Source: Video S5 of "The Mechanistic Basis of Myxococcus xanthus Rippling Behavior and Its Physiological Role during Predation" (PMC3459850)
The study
The authors combine an agent-based computer model with time-lapse microscopy of the predatory soil bacterium Myxococcus xanthus to study how its cells move collectively on agar and on prey bacteria (E. coli).

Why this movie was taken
To follow the edge of an M. xanthus colony on nutrient (CTT) agar in two conditions, side by side. Left panel, labelled "With prey": agar carrying E. coli. Right panel, labelled "Without prey": agar alone. Images are greyscale transmitted light, probably differential interference contrast (DIC; not stated for this movie); no fluorescence is shown. The black line is drawn on by the authors and marks the current colony boundary; the stationary grey line marks the boundary at the start of the movie. The colony is below the line. One frame every 4 min, 31 frames, about 2 h; the clock (h:min:s) at top left runs from 00:40:02 to 02:40:04. Scale bar 50 µm, shown in the left panel.

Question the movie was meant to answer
How does the position of the colony edge change over time on prey and off prey?

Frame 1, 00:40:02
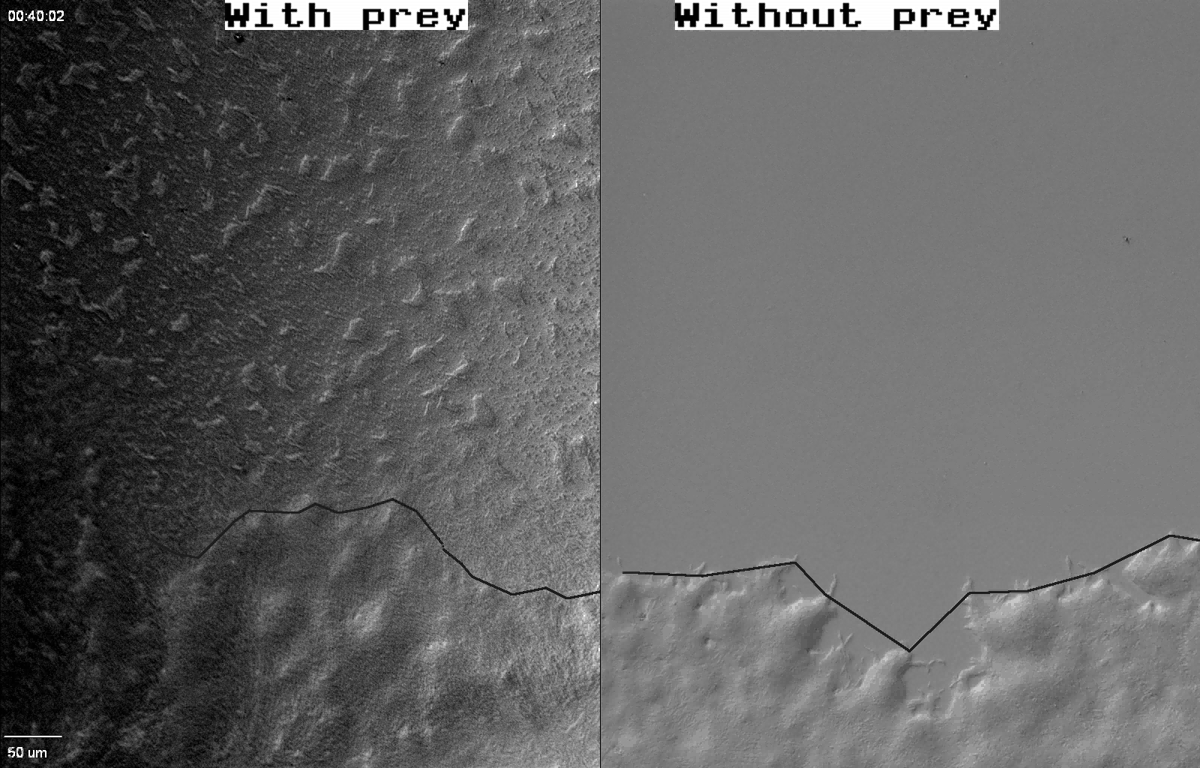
Myxococcus xanthus is a predatory soil bacterium whose rod-shaped cells glide as a dense, cooperative swarm. From other work, two engines drive it: type IV pili that pull cells along in groups, and adhesion complexes that propel single cells. Cells periodically reverse, so a colony spreads only if its edge cells make net outward progress. On prey they kill E. coli largely by contact, lyse it and feed on the released nutrients, and contact-triggered reversals can organise them into travelling ripples. CTT agar feeds the predator in both panels, so the comparison asks what prey adds to spreading. Doubling takes several hours, so movement should dominate over growth here.

At this starting point both swarms are thick, multilayered sheets. Without prey, the sheet ends sharply at bare agar, with slender groups of cells poking past the front and loose rafts and strands in a deep notch. With prey, the swarm abuts a granular E. coli lawn, making its edge subtler, especially on the poorly lit side. The raised clusters tens of micrometres long scattered across the lawn could be prey clumps or advance groups of M. xanthus. The prey-side swarm has broad undulations, but one frame cannot show whether they travel as ripples.

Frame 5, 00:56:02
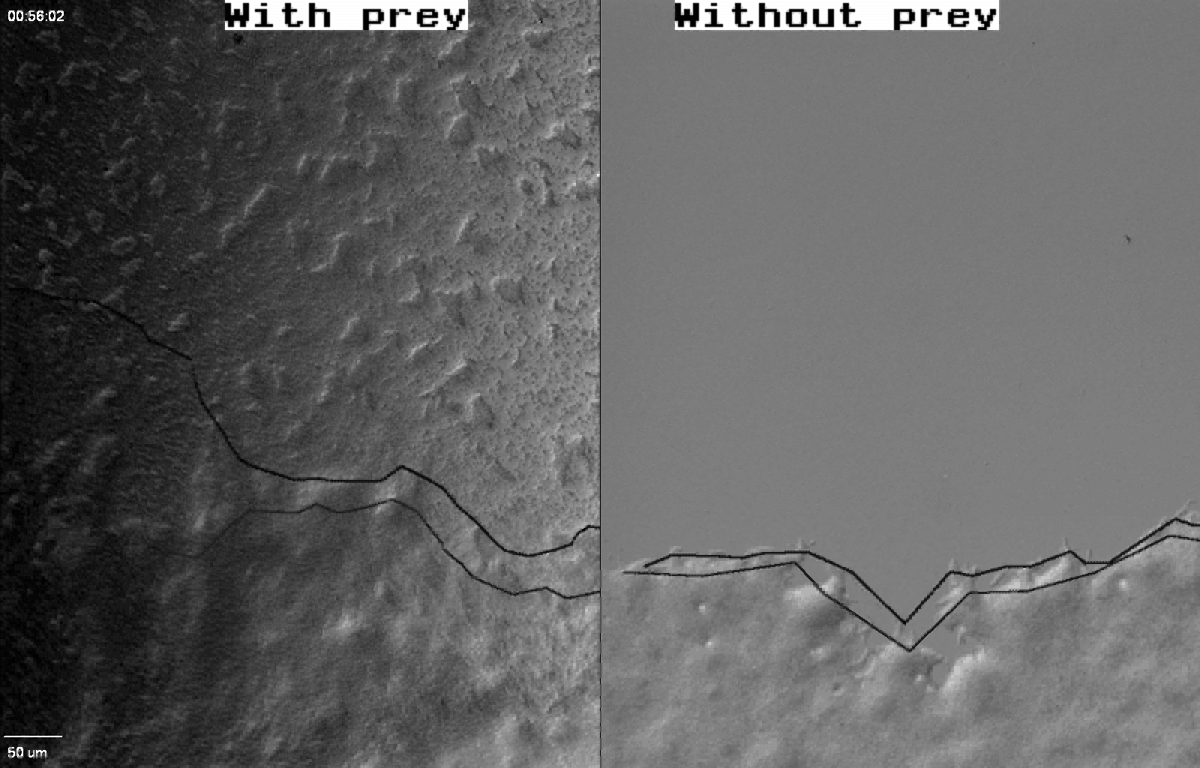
Both swarms are making net outward progress, and the one on prey is already moving faster. Its traced front has gained roughly 25-60 µm over most of the well-lit edge in 16 minutes, mostly in the second half. The prey-free front has gained about 10-25 µm, and almost nothing at one spot. The larger apparent gain on the dark side is less certain because the starting boundary there was not fully traced. Growth is too slow to explain these gains; cell movement probably dominates, with reversals cancelling much of each cell's travel.

Without prey, slender cell groups still lead the front, while the rafts and strands in the notch merge into a more continuous sheet, probably through cohesive group motility.

Many clumps on the lawn stay in place until the predator front reaches them, which favours prey material over advance M. xanthus groups. The prey-side undulations rearrange between frames, but I cannot follow individual crests well enough to call them ripples.

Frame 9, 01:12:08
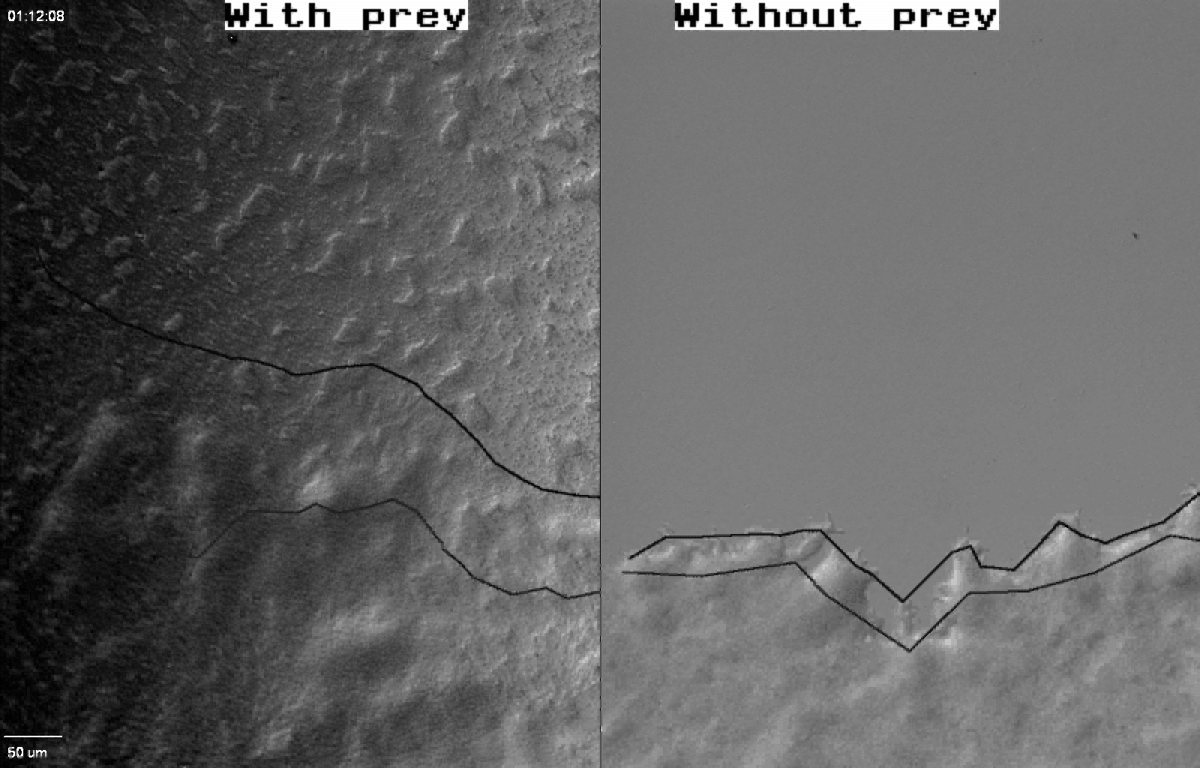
The swarm on prey is pulling clearly ahead, but in a burst. The central traced front gains roughly 75-100 µm and the best-lit flank 35-75 µm, almost all in the first 8 minutes. A step of about 50 µm in the first 4 minutes would need over 10 µm/min, against about 4 µm/min for single cells on agar (PMC2230681), so part of it is probably the boundary being redrawn: lawn ahead of the earlier line was already being disturbed. The limit of undisturbed lawn retreats more modestly, by about 30-60 µm along much of the front, which is nearer the pace cells could make. Without prey, most of the edge gains 10-27 µm. Total traced gains are about 90-140 µm on prey and 15-45 µm off it.

Raised clumps ahead of the predators hold their positions until the front arrives, further favouring prey material. Behind it, the pitted lawn gives way to a smoother, undulating layer, as expected if M. xanthus cells penetrate and lyse E. coli, though lysis is not resolved. Prey contact may alter reversals to favour outward travel; a wetter or softer lawn could also help. The swells still cannot be tracked as ripples.

Without prey, sheets advance along both flanks of the notch, but it stays partly open, with loose strands of cells still crossing it. Cell groups still lead locally, and some stretches barely move.

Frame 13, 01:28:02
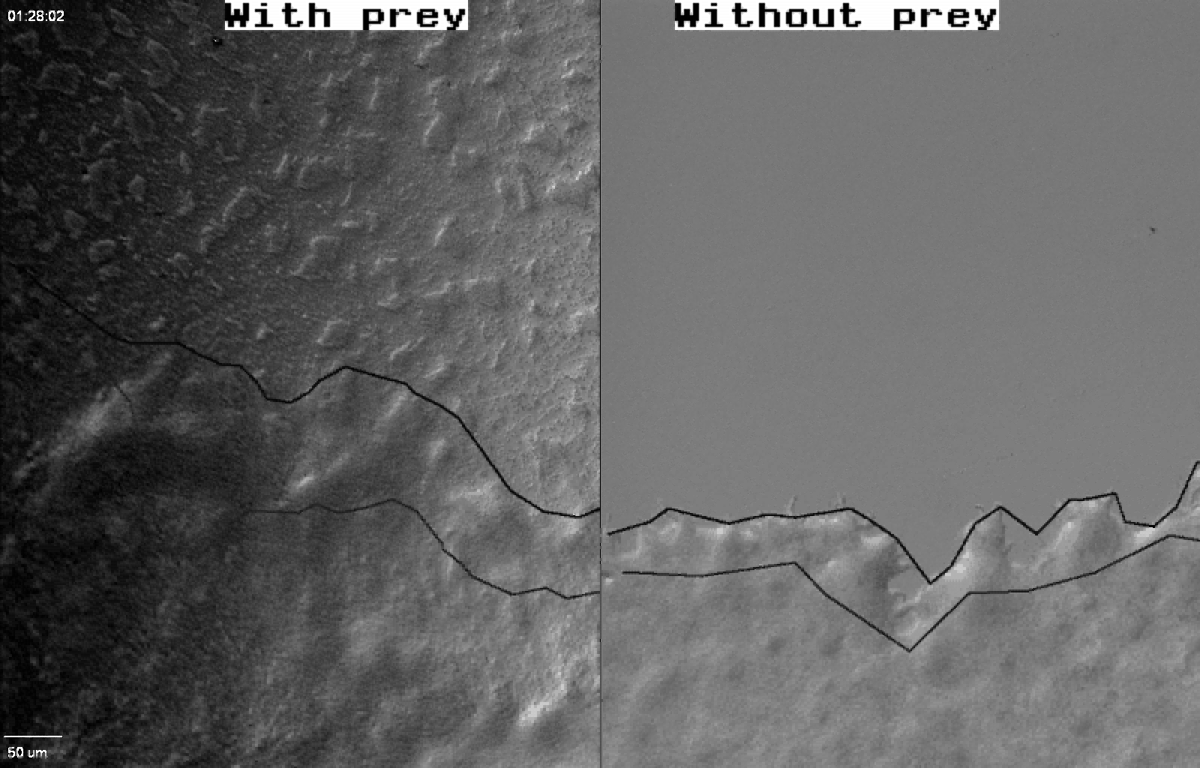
The swarm on prey slows here rather than stopping. Its traced front shows no consistent gain and falls back up to about 20 µm in places, yet the limit of undisturbed lawn keeps retreating by roughly 10-30 µm, so predator cells are still entering new lawn and the fallbacks are boundary placement, with a small drift of the lawn. Prey-free cells gain about 3-30 µm after allowing for a 5 µm outward image drift, so the prey-side lead grows little or narrows.

Behind the prey-side front, cells redistribute: one ridge sharpens and lengthens toward the edge, another narrows nearly in place, and a deeper swell fades. Ridges near the front keep much of their pattern from one frame to the next and look more like aligned streams or mounds than travelling ripples. Local crowding, reversals or time spent killing E. coli could slow the advance.

Without prey, cells build thick, rounded lobes, consistent with cohesive group motility, while a ragged-edged thin or bare gap remains in the notch.

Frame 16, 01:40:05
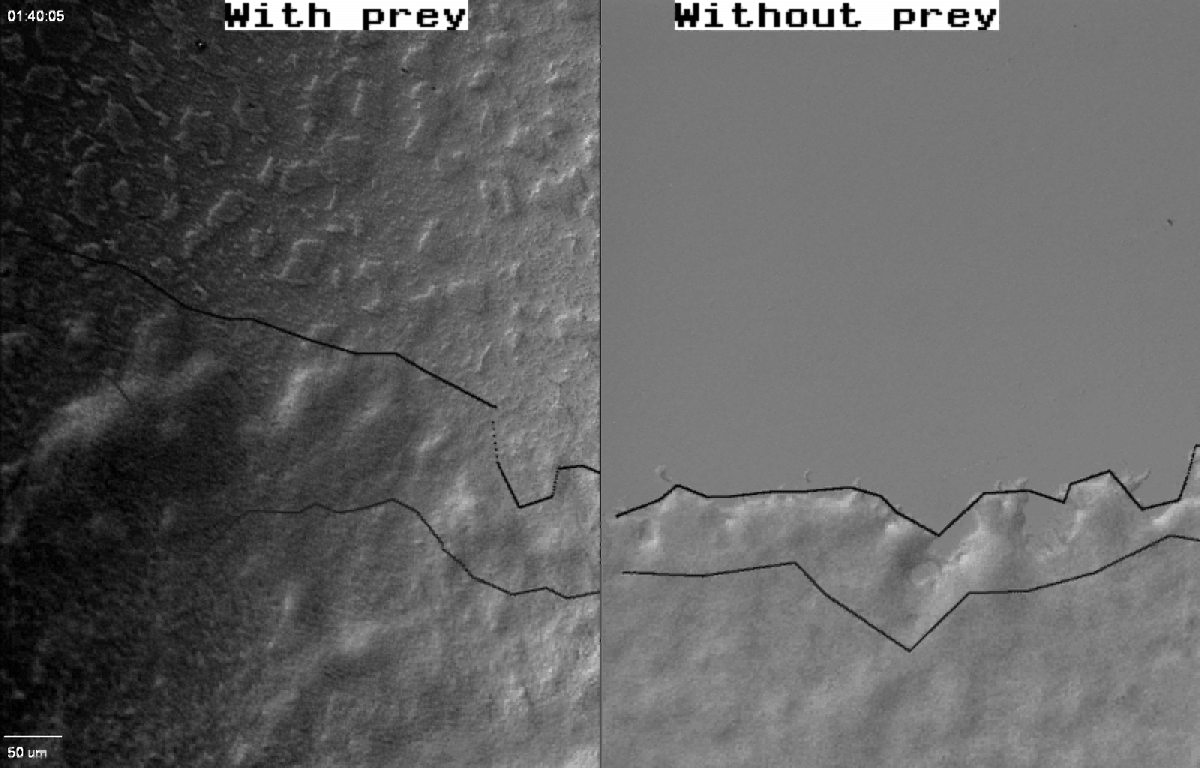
The swarm on prey moves faster again. The traced front gains roughly 15-70 µm over most of its length but almost nothing in a pocket on the well-lit side. The lawn in that pocket is already being disturbed some 50-70 µm ahead of the line, and the limit of undisturbed lawn retreats by a more even 35-45 µm everywhere, so the pocket is more likely a conservative tracing than lawn resisting penetration. Total traced gain is about 120-185 µm relative to the lawn, outside the pocket.

In the newly invaded lawn, predator cells form several roughly parallel ridges about 50-70 µm apart. Their spacing recalls ripples, but the pattern barely changes over 4 minutes. In a rippling swarm filmed for the same study, crests and troughs largely exchange places over 4 minutes and return after about 8-10, so a pattern that holds still at this sampling is unlikely to be counter-moving crests. Aligned streams or pile-ups of cells fit better.

Without prey, cells gain about 5-20 µm over most of the edge. Flanking groups bridge the notch, probably through cohesion, but gaps remain behind the traced boundary, so its jump of about 40 µm there overstates filling.

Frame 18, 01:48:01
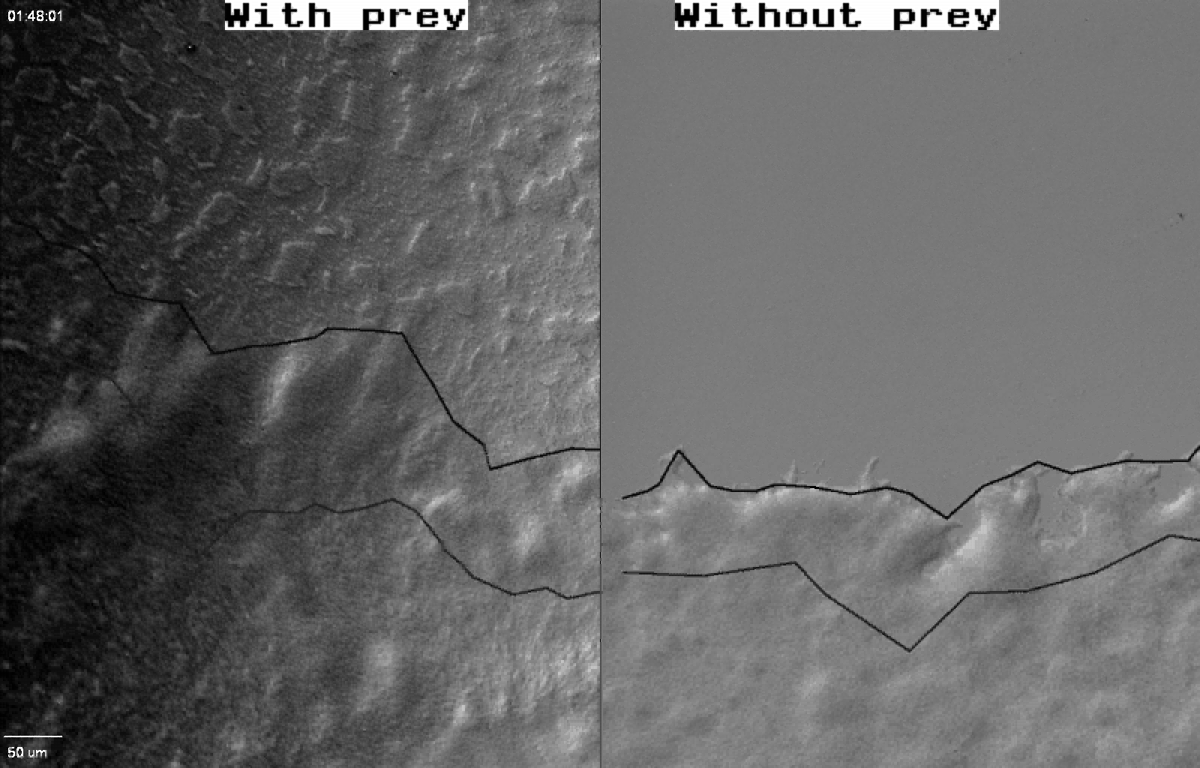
The swarm on prey advances steadily although its traced edge jumps about. The trace gains up to about 40 µm in the pocket it had left behind and 15-25 µm centrally, and falls back up to 30 µm on either side. The limit of undisturbed lawn retreats along the whole front by about 17-55 µm, so predator cells did not withdraw, and the pocket's apparent catch-up is the line reaching cells already there. Ridges brighten or appear just behind it, suggesting predators piling in.

Near the front, one bright ridge stays almost fixed relative to the lawn while its neighbours thin into streaks, consistent with aligned cell streams. Deeper in, behind the starting boundary, swells disappear and others arise within 4 minutes, and the pattern tends to resemble itself more after 8 minutes than after 4. That is how undersampled ripples would look, although I cannot follow a crest.

Without prey, much of the edge gains under 10 µm. Slender groups still probe the agar, probably by group motility, while a gap stays open behind the trace. The images have by now drifted about 20 µm outward on the prey-free side and 9 µm inward on the prey side; allowing for this, total gains are roughly 115-190 µm on prey and 40-85 µm off prey outside the notch.

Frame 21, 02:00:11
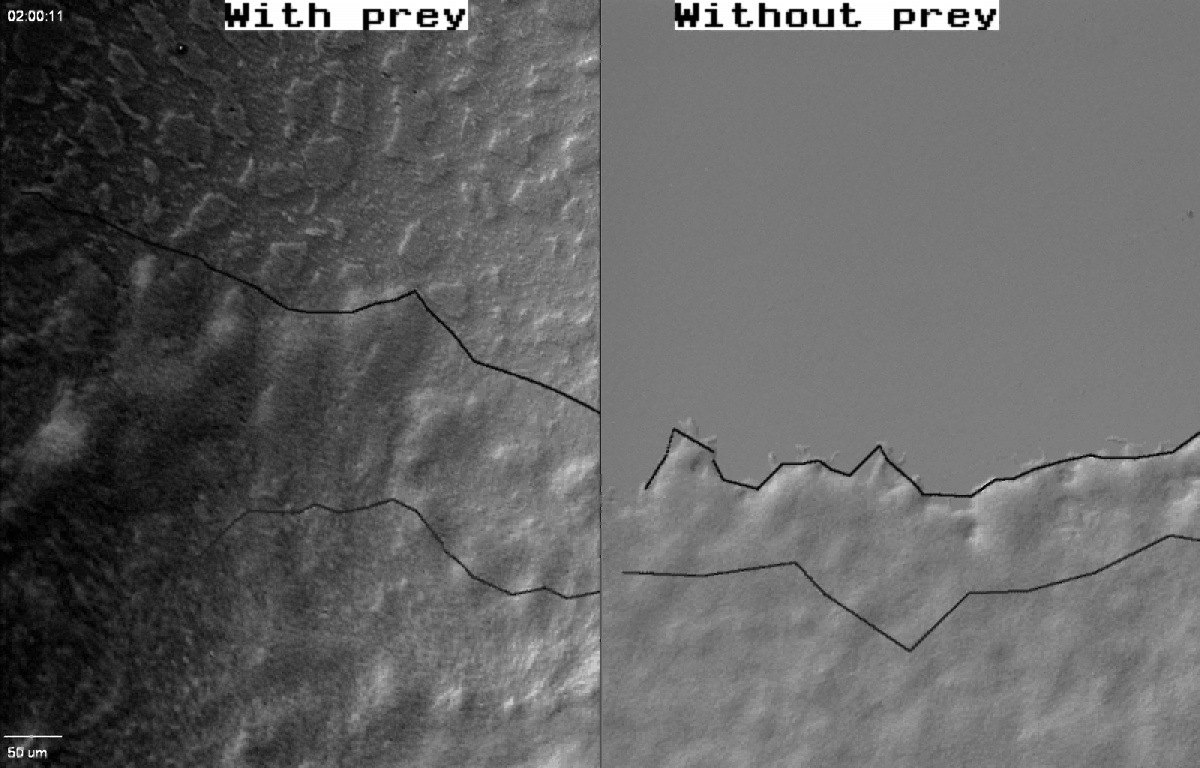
The swarm on prey again pushes into the lawn. The trace gains about 15-90 µm, mostly in the first 8 minutes, with the largest gains beside the central front, where it had dropped back; the limit of undisturbed lawn retreats only about 10-40 µm, so much of the larger steps is recovered tracing error. Total traced advance is now roughly 175-250 µm relative to the lawn.

Behind this front, predator cells keep redistributing: the long-lived bright ridge breaks up, a curved ridge forms on the well-lit side then broadens in place, and short ridges appear in newly invaded lawn on the dark side. Near the front such ridges change gradually, as temporary pile-ups of aligned cells would. Farther back, behind the starting boundary, mounds trade places between frames and partly return after 8 minutes, which fits undersampled ripples better.

Without prey, cells gain about 0-18 µm along most of the edge, totalling 55-95 µm over the agar outside the notch. Flanking cells now nearly fill the gap behind the trace, leaving only small pits. Where slender groups led, broader lobes follow, probably because pili and cell contacts draw neighbours along.

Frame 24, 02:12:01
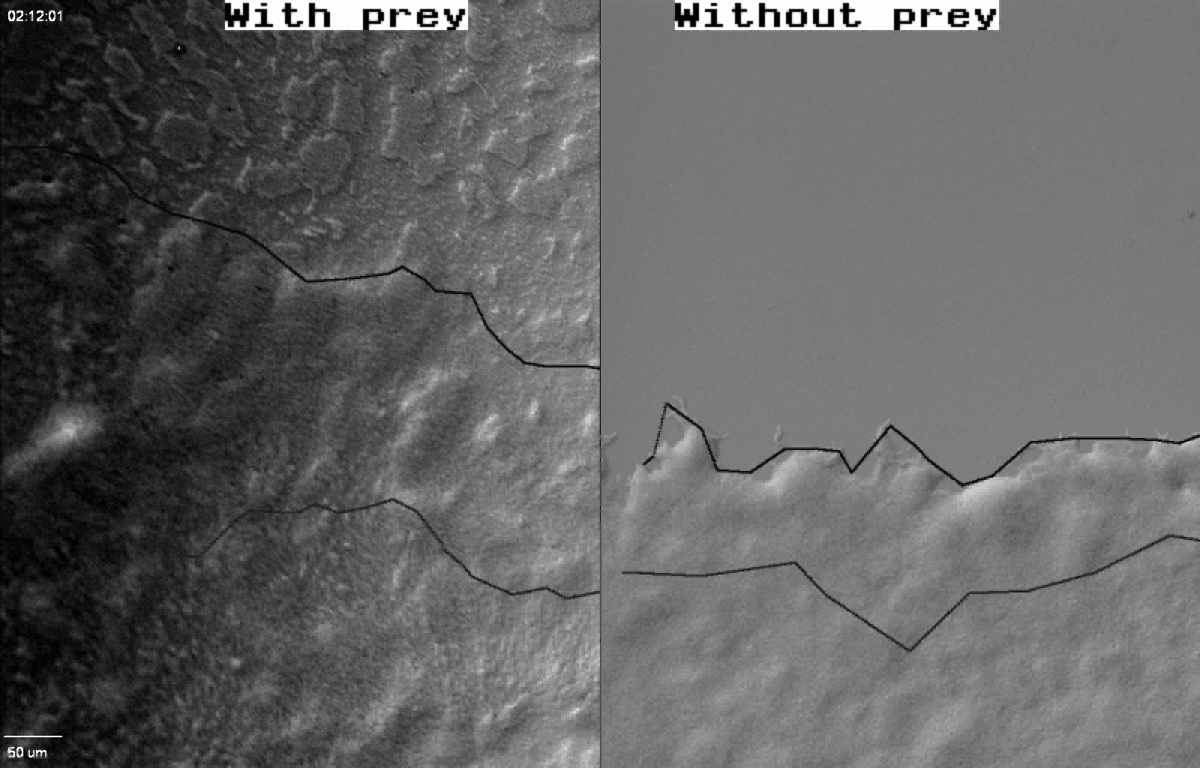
The swarm on prey keeps a steady outward push, gaining about 15-50 µm along the traced front, with the limit of undisturbed lawn retreating by about 30-60 µm. The central tip jumps ahead and then slips back about 15 µm, within tracing error. Relative to lawn and agar, total advance is now roughly 205-270 µm on prey against about 65-110 µm off it outside the notch.

On the well-lit side, predator cells sharpen the broadened ridge into a streak nearly 100 µm long, pointing toward the front. It stays in place through the interval, as do some mounds beside it, while ridges on the dark side fade. Such persistence favours a stream or pile-up of cells here, though cell direction is not resolved.

Deep behind the starting boundary the swarm behaves differently: bright mounds and dark gaps tend to exchange places between successive frames. In a rippling swarm filmed for the same study, crests and troughs likewise largely swap over 4 minutes. Cells there are therefore probably beginning to ripple, while those near the front stream.

Without prey, cells gain about 5-23 µm over most of the edge. The last pits near the old notch smooth over as lobes thicken, while slender groups still probe ahead.

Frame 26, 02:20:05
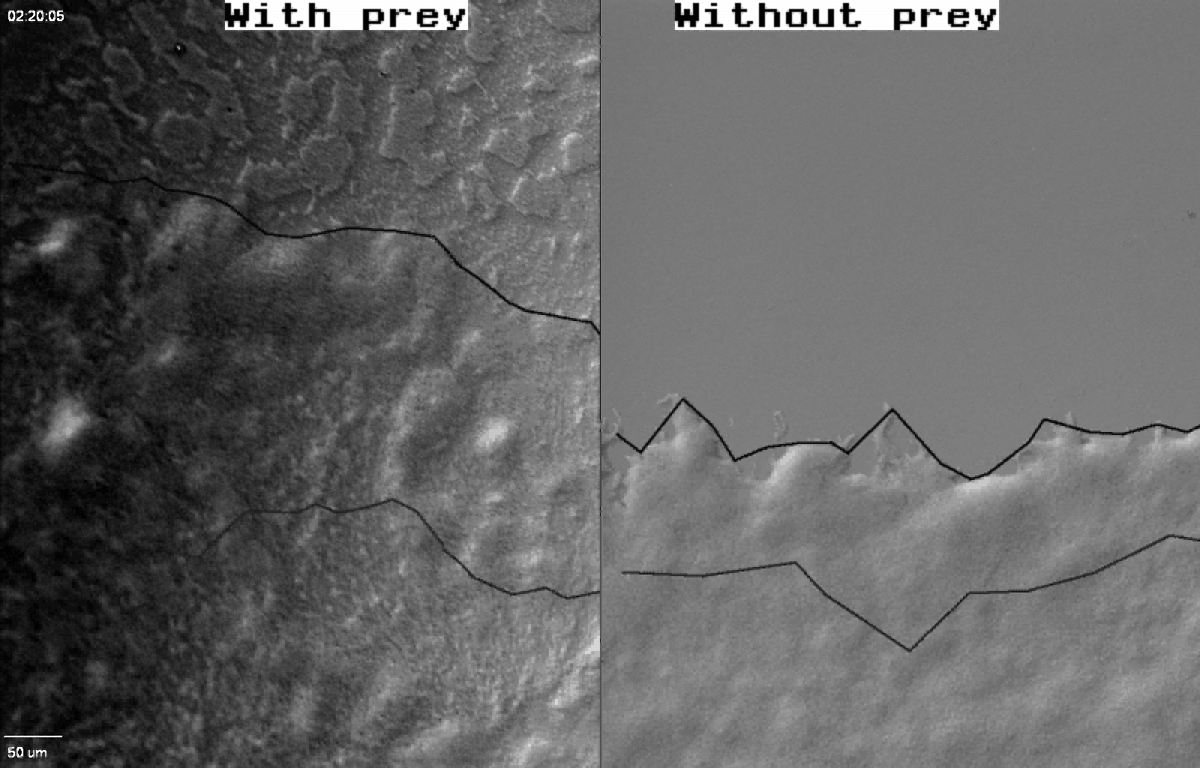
The swarm on prey keeps penetrating the lawn, gaining about 15-45 µm along most of its front, more of it in the first 4 minutes; the small fallback on the far dark side is within tracing error. Over 100 minutes, allowing for image drift, the two swarms have averaged roughly 2.4-3.1 µm/min on prey and 0.8-1.2 off it. Single cells glide at about 4 µm/min and swarms on nutrient agar spread at up to about 1.6 (PMC2230681), so prey could raise net spread by letting reversals cancel less travel, without faster gliding.

Near the front, predator cells remodel pile-ups in place. The well-lit streak bends into an arc, the mound beside it brightens while moving about 10 µm, and a dark-side streak shortens into a compact mound. New mounds rise in freshly invaded lawn. This favours local crowding or aligned streams there. Deep behind the starting boundary, mounds and gaps again tend to swap places in 4 minutes, the alternation expected of ripples sampled too slowly to follow.

Without prey, gains are about 3-22 µm. Much of that comes from slender groups reaching over agar the thick sheet has not yet covered.

